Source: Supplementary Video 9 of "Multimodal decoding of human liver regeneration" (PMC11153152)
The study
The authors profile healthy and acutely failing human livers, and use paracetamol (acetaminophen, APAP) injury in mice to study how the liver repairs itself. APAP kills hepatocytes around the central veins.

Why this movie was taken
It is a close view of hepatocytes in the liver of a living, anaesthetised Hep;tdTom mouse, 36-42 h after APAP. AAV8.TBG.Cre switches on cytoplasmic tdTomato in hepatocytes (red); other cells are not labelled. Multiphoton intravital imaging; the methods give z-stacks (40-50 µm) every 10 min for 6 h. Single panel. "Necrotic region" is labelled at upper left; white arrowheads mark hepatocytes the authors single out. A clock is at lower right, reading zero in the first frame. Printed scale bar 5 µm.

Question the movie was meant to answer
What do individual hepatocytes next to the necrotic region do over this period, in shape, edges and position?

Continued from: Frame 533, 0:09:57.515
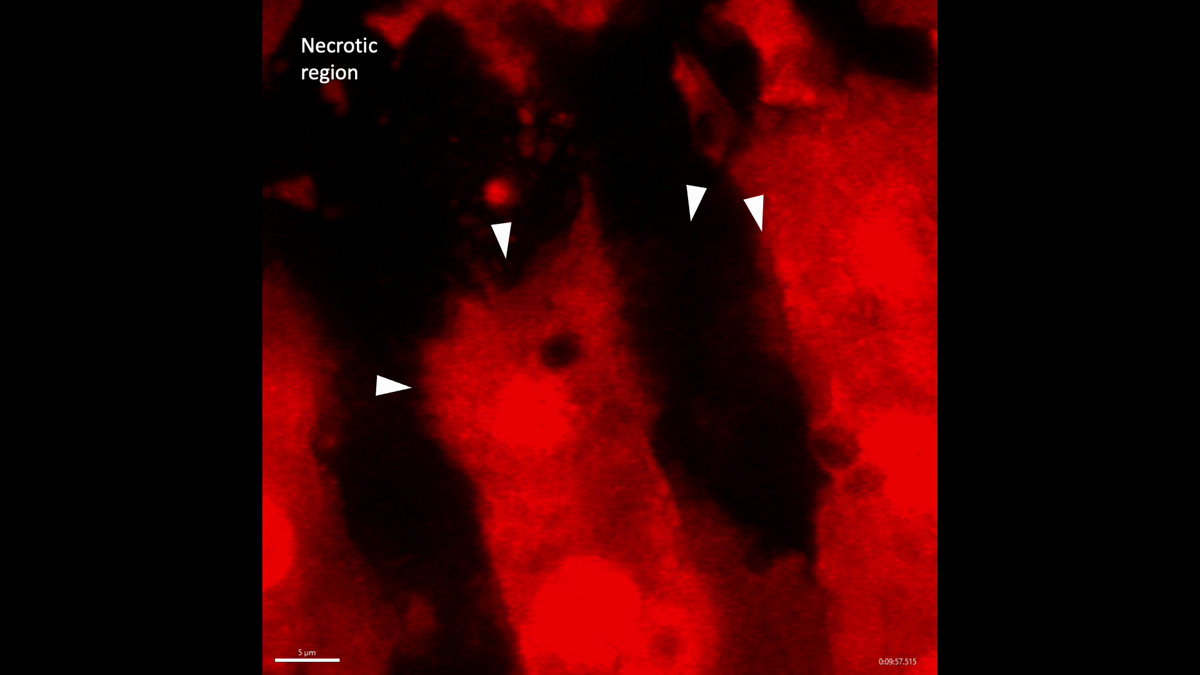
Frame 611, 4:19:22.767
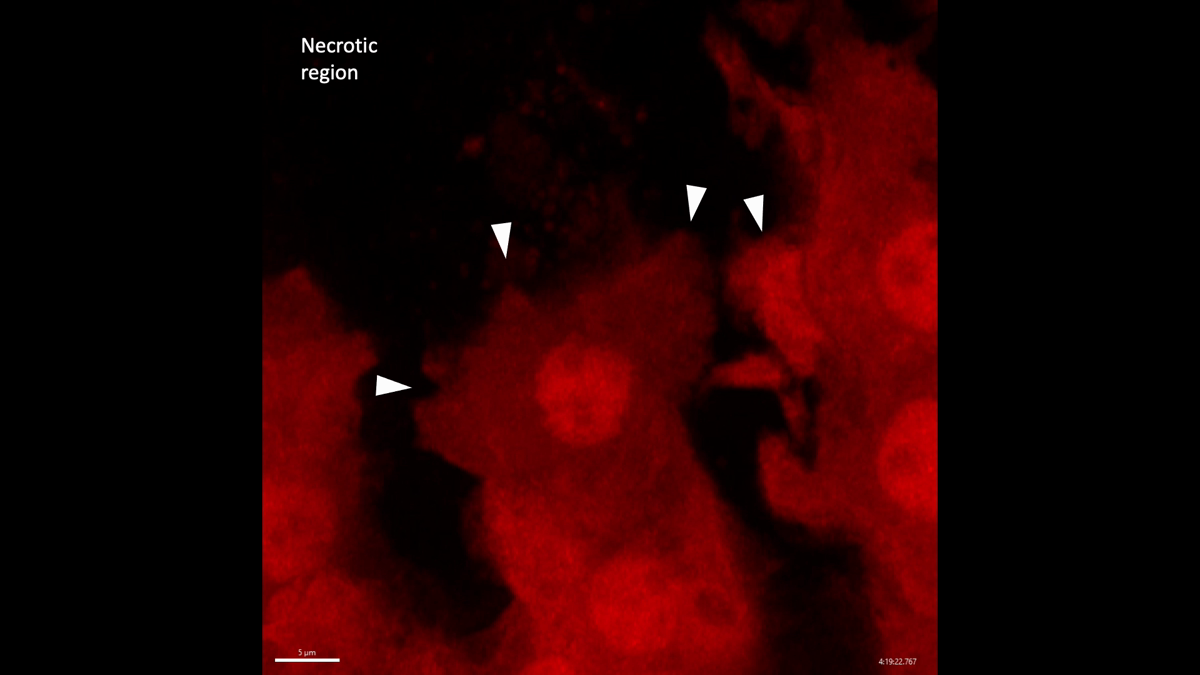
The border hepatocytes repeat their known change of shape, since the clock has only jumped forward through the same recording, but the timing of their brightness argues against the front cell having thinned as it spread. Its cytoplasm facing the dead tissue is about three-quarters as bright as the cytoplasm well behind its nucleus at 0:10, before the broad front appears. The ratio stays between about 0.7 and 0.8 through 0:50, 1:40 and on to 4:10. It slips to about two-thirds only at 4:19, and then because the tissue behind brightens rather than because the front dims.

From 1:40 to 4:19 the front cell and its far-left neighbour each lose about a third of their tdTomato, as shared bleaching would cause and leakage from one damaged cell would not. The front was therefore probably thin or sloping from the beginning. Earlier the cells behave differently: most tissue brightens between 0:20 and 1:20, here and in another field with the same clock (Supplementary Video 8), which points to optics or depth rather than to biology. The front nucleus's outline swells between 0:20 and 0:40 and shrinks again by about 2:10, but saturation and depth both exaggerate this.

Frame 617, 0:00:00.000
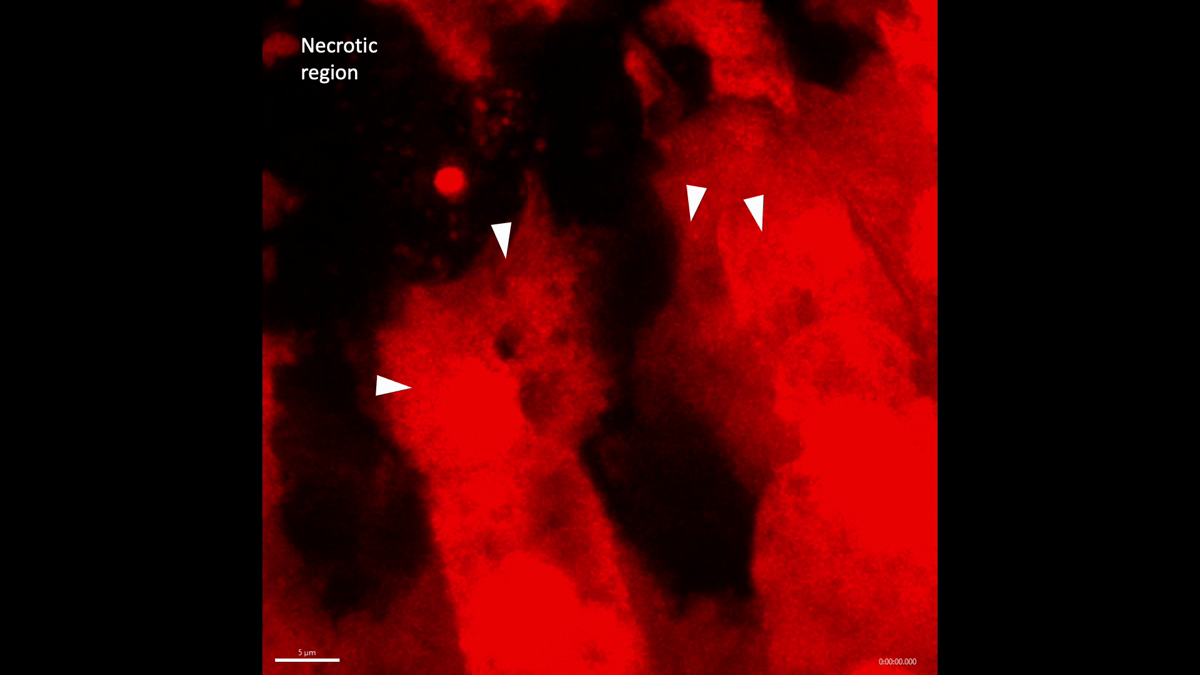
The border hepatocytes have not retracted or regained tdTomato; the clock has wrapped to 0:00, so this is a replay.

Setting start beside end shows that widening is not confined to the front cell. The cell behind it, farther from the dead tissue, has its flank facing the far-left neighbour only about 5 µm from the centre of its nucleus at 0:00, but about 9 µm at 4:19, while its opposite flank changes by about 1 µm. The front cell widens on the same side by a similar amount, and both nuclei shift together.

Both hepatocytes could be spreading into the space beside them, but a different optical section through a shared sloping side would also widen them together. Depth is the stronger rival for the first part, since roughly half of the rear flank's gain had come by 1:20, through the abrupt steps. The rest was slow and came in a steadier view, as did the last part of the front cell's gain, so it fits real spreading better. The front cell's jagged edge and sharp step against the rear cell, where a nearly straight flank ran at 0:00, also favour some local, probably actin-driven remodelling.

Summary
Paracetamol is known to kill hepatocytes around central veins, leaving survivors to refill the tissue by dividing, enlarging or moving. Here, tdTomato-retaining hepatocytes border a necrotic region containing mostly specks and remnants. At 0:00 to 0:20 the front cell on the left tapers to a point facing the dead tissue. By 0:40 it has a broad, angular front, but faint tdTomato already lay there at 0:20 and its nuclear outline enlarged in the same step, so a depth change probably revealed part of it. A second abrupt step between 1:00 and 1:20 moves its left flank from about 9 to 11.5 µm from the nucleus, while living and dead material shift together. Afterwards the changes are slow: the flank reaches about 13 µm by 2:20, and a thin process grows from the right-hand tissue toward the left cell. The outline then holds to 4:39. Actin-driven protrusion followed by adhesion is probable, but neither is labelled. Nuclei stay round, and no division or fragmentation is visible. tdTomato rises until about 1:20 and then fades in all cells, the fading probably being photobleaching. Clock resets were replays.

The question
Partly answered. The front hepatocyte changes from tapered to broad-fronted with a jagged flank, mostly by 1:40. The front never reaches farther from its nucleus than the old tip did, and nuclei largely shift with the debris, so the movie supports local spreading rather than migration into the necrotic region. The two abrupt early steps also occur in another field with the same clock (Supplementary Video 8), so they are not purely local cell behaviour. The slow changes after 1:20, about 1.5 µm at the flank and 3 µm at the process tip, are the best evidence for real protrusion. Net spreading of the right-hand lobe is unproven, because a dim sheet already occupied much of that gap at 0:00. One plane cannot settle this; the full z-stacks might. Distances depend on the printed 5 µm bar.

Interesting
1. A thin process develops from the tail of the right-hand lobe. Its tip comes about 3 µm closer to the left cell's nucleus between 1:20 and 2:20, then mostly stays 1 to 2 µm from that cell's flank, while its base later looks separated. It could be a protrusion that re-establishes contact between survivors. Moderate confidence in the growth, low in its purpose; a sloping edge is possible. Test: multicolour hepatocyte labelling with actin and E-cadherin reporters, and actin inhibition.

2. A dim, sharply edged shelf about 2 µm wide lines the front cell's left flank from 0:40 to 1:00, before bright cytoplasm advances there and the point blunts. A thin lamella may lead and cytoplasm fill it afterwards. Low confidence, because the cell's sloping side would look similar. The cell's front is about three-quarters as bright as the cytoplasm behind its nucleus before and after broadening, so progressive flattening is not shown. Test: reconstruct thickness and volume from z-stacks with a membrane label.

3. Fine debris keeps its pattern from 0:50 to 4:19, whereas larger bodies appear and disappear. Small remnants may be trapped in persisting matrix while phagocytes or fluid move larger ones. Low confidence, because bodies may cross the plane. Test: image labelled macrophages and neutrophils with collagen second-harmonic signal, then deplete phagocytes.

